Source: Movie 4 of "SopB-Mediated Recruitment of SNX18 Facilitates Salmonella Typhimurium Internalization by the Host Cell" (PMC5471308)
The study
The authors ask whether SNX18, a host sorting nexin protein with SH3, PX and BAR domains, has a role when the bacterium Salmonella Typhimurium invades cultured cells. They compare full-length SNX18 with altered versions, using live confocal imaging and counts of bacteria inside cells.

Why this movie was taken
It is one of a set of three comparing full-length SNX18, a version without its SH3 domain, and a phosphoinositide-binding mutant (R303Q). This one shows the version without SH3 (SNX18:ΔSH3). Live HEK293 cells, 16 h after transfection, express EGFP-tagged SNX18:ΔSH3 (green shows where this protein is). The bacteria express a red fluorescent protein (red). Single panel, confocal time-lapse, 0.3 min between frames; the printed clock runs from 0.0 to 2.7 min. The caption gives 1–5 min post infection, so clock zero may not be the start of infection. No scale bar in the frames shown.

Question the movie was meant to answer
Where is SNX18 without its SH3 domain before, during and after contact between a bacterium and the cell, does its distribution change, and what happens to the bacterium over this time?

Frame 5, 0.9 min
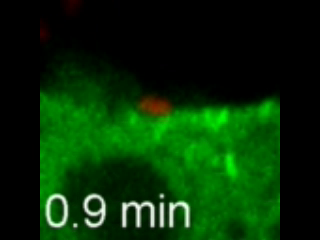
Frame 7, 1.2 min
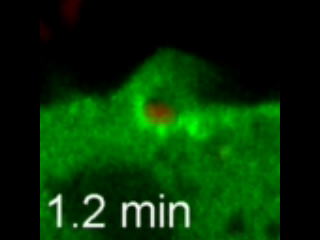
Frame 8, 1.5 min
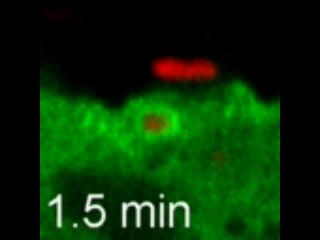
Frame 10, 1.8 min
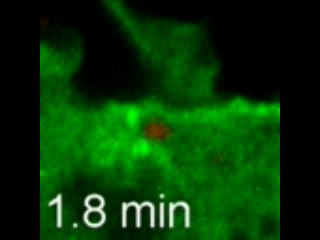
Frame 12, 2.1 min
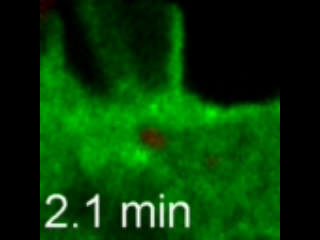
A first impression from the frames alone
SNX18 without SH3 forms a brief ring at the entry site whose brightest arc switches ends within one interval. Seen: at 1.2 min a broken crescent lies along one end and the inner face of the bacterium. At 1.5 min an uneven ring surrounds it with the brightest arc at the opposite end, and at 1.8 min the ring is gone while the bacterium is still in the plane. Known: SNX18's PX-BAR unit binds phosphoinositides and curved membrane. Inference: lipid and curvature binding may be enough for short-lived recruitment, and the arc may follow the closing lip of the cup or a travelling lipid patch. Rotation of the vacuole or folded cytoplasm could also explain it.

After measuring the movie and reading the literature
Mutant SNX18 briefly coats an entering Salmonella
In one filmed entry, a host protein missing its SH3 part briefly coats a Salmonella bacterium as it is swallowed and is gone from the imaged plane at the next time point, as the source paper already shows; its brighter side changes between two images, for a reason this movie cannot settle.

What cannot be tested comes first: this is one bacterium in one cell, three images 18 s apart, in a single plane without a membrane dye or cytosolic reference, and endogenous SNX18 is present. The pattern can be seen; its cause cannot be tested here.

Salmonella enters by making the host membrane fold around it; the fold closes and pinches off as a vacuole. SNX18 joins that membrane briefly. The movie asks whether it still does so without SH3, the part needed to bring in dynamin-2 and N-WASP.

In this event it does. At 1.2 min a crescent lies along the left and cell-facing sides of the bacterium. At 1.5 min an uneven ring surrounds it, 1.45-1.58 times brighter than further out, above the 99th percentile (1.39) of random placements. At 1.8 min the ratio is 0.91-0.96, although the bacterium's red signal is unchanged. The same measure peaks at 1.53 and 1.73 in 2 of 2 full-length movies and never exceeds 1.23 in the one lipid-binding-mutant (R303Q) movie. Against this, the 1.2 min value (1.21-1.22) is no higher than R303Q's, and simply counting profiles with a local peak fails to separate R303Q.

The brighter side does change: left/right goes from 192/139 to 155/189 for 12 of 12 mask choices, a change matched at 0.08% of random positions. Each asymmetry alone is weaker: 1.5% and 8.2% of positions do as well. The first crescent is also not confined to one end.

In 2 of 2 full-length movies taken three times faster, label begins on the cell-facing side and is strongest outward within about 6-18 s. At 18 s per image that would look like a jump, so coarse sampling of an ordinary closure is the likeliest reading. But here the shift is mainly sideways, and a bright patch already lay to the right at 1.2 min and may have met the vacuole. Neither can be excluded. Recruitment by lipid and curvature binding alone is also unproved: the authors themselves suggest dimers with endogenous SNX18.

The main result is in the paper. It reports transient association of the SH3-deleted protein with the nascent vacuole and calls SH3 dispensable for targeting; Fig. 5B prints this ring; Fig. 3 shows base-to-mouth labelling, ring and loss for full length. The nearest outside parallel opened is SNX9 at clathrin pits, recruited without SH3 but not without lipid binding. Only the side change in one event goes unremarked. Low interest.

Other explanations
1. A pre-existing bright patch met the vacuole, explaining the right-hand arc (about 25%). For: a spot of 240 at (192,128) at 1.2 min; arc peak at (174,121) at 1.5 min, 19 px away (about 0.9 µm, scale estimated from Fig. 5B), with no equal peak left behind; similar spots up to 231 lay over 60 px away at 0.9 min. Against: it does not explain the raised left, upper and lower sides. Not testable at 18 s.
2. Texture: the second asymmetry alone is not exceptional (8.2% of positions) (about 10% for the switch). Against: the combined change is rare (0.08%).
3. Rotation carrying a fixed patch (about 3%). Against: axis turned about 9 degrees. A flip is invisible.
4. Folded cytoplasm or focus (about 7% for the ring). For: a ruffle overlies the bacterium at 1.2 min, where the ratio is no higher than R303Q's. Against: 1.45-1.58 at 1.5 min against at most 1.23 in R303Q.
5. Ring still present outside the plane at 1.8 min: not excluded; the bacterium stays in plane with no raised shell.
6. Recruitment through dimers with endogenous SNX18: not excluded, and raised by the authors.

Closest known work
PMC5471308 (source, opened): nearest; same event, ring and reading. Left as new: only the remark that the brighter side changed in one interval of one ΔSH3 event.
PMC5481832 (opened, passages): SNX9 without SH3 is recruited normally to stalled clathrin pits, a lipid-site mutant is soluble, and SNX9 (likewise SNX18) assembles at the pit neck; different protein and structure, no Salmonella.
PMC2966440 (opened, passages): made ΔSH3-SNX18, which does not raise macropinosome number; SNX18 on early macropinosomes.
PMC5674896 (abstract only): SNX9 assembly via PX-BAR needs curvature plus PI(4,5)P2 and PI(3)P.
Piscatelli et al. 2016 (SNX9 in Salmonella invasion via PX): known only through the source's discussion; not found by search.

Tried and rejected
Drift, repeated frames, saturation, loss of bacterial focus and in-plane rotation as causes: rejected. Chance texture: rejected for the 1.5 min ring and for the combined change of side; not rejected for the 1.5 min asymmetry alone, nor for the overall shell brightness at 1.2 min. Count of radial profiles with a peak as evidence for a ring: dropped, because R303Q scores as high. Automatic inward/lateral vectors for Movie 4 stopped on an error; left/right means used instead.

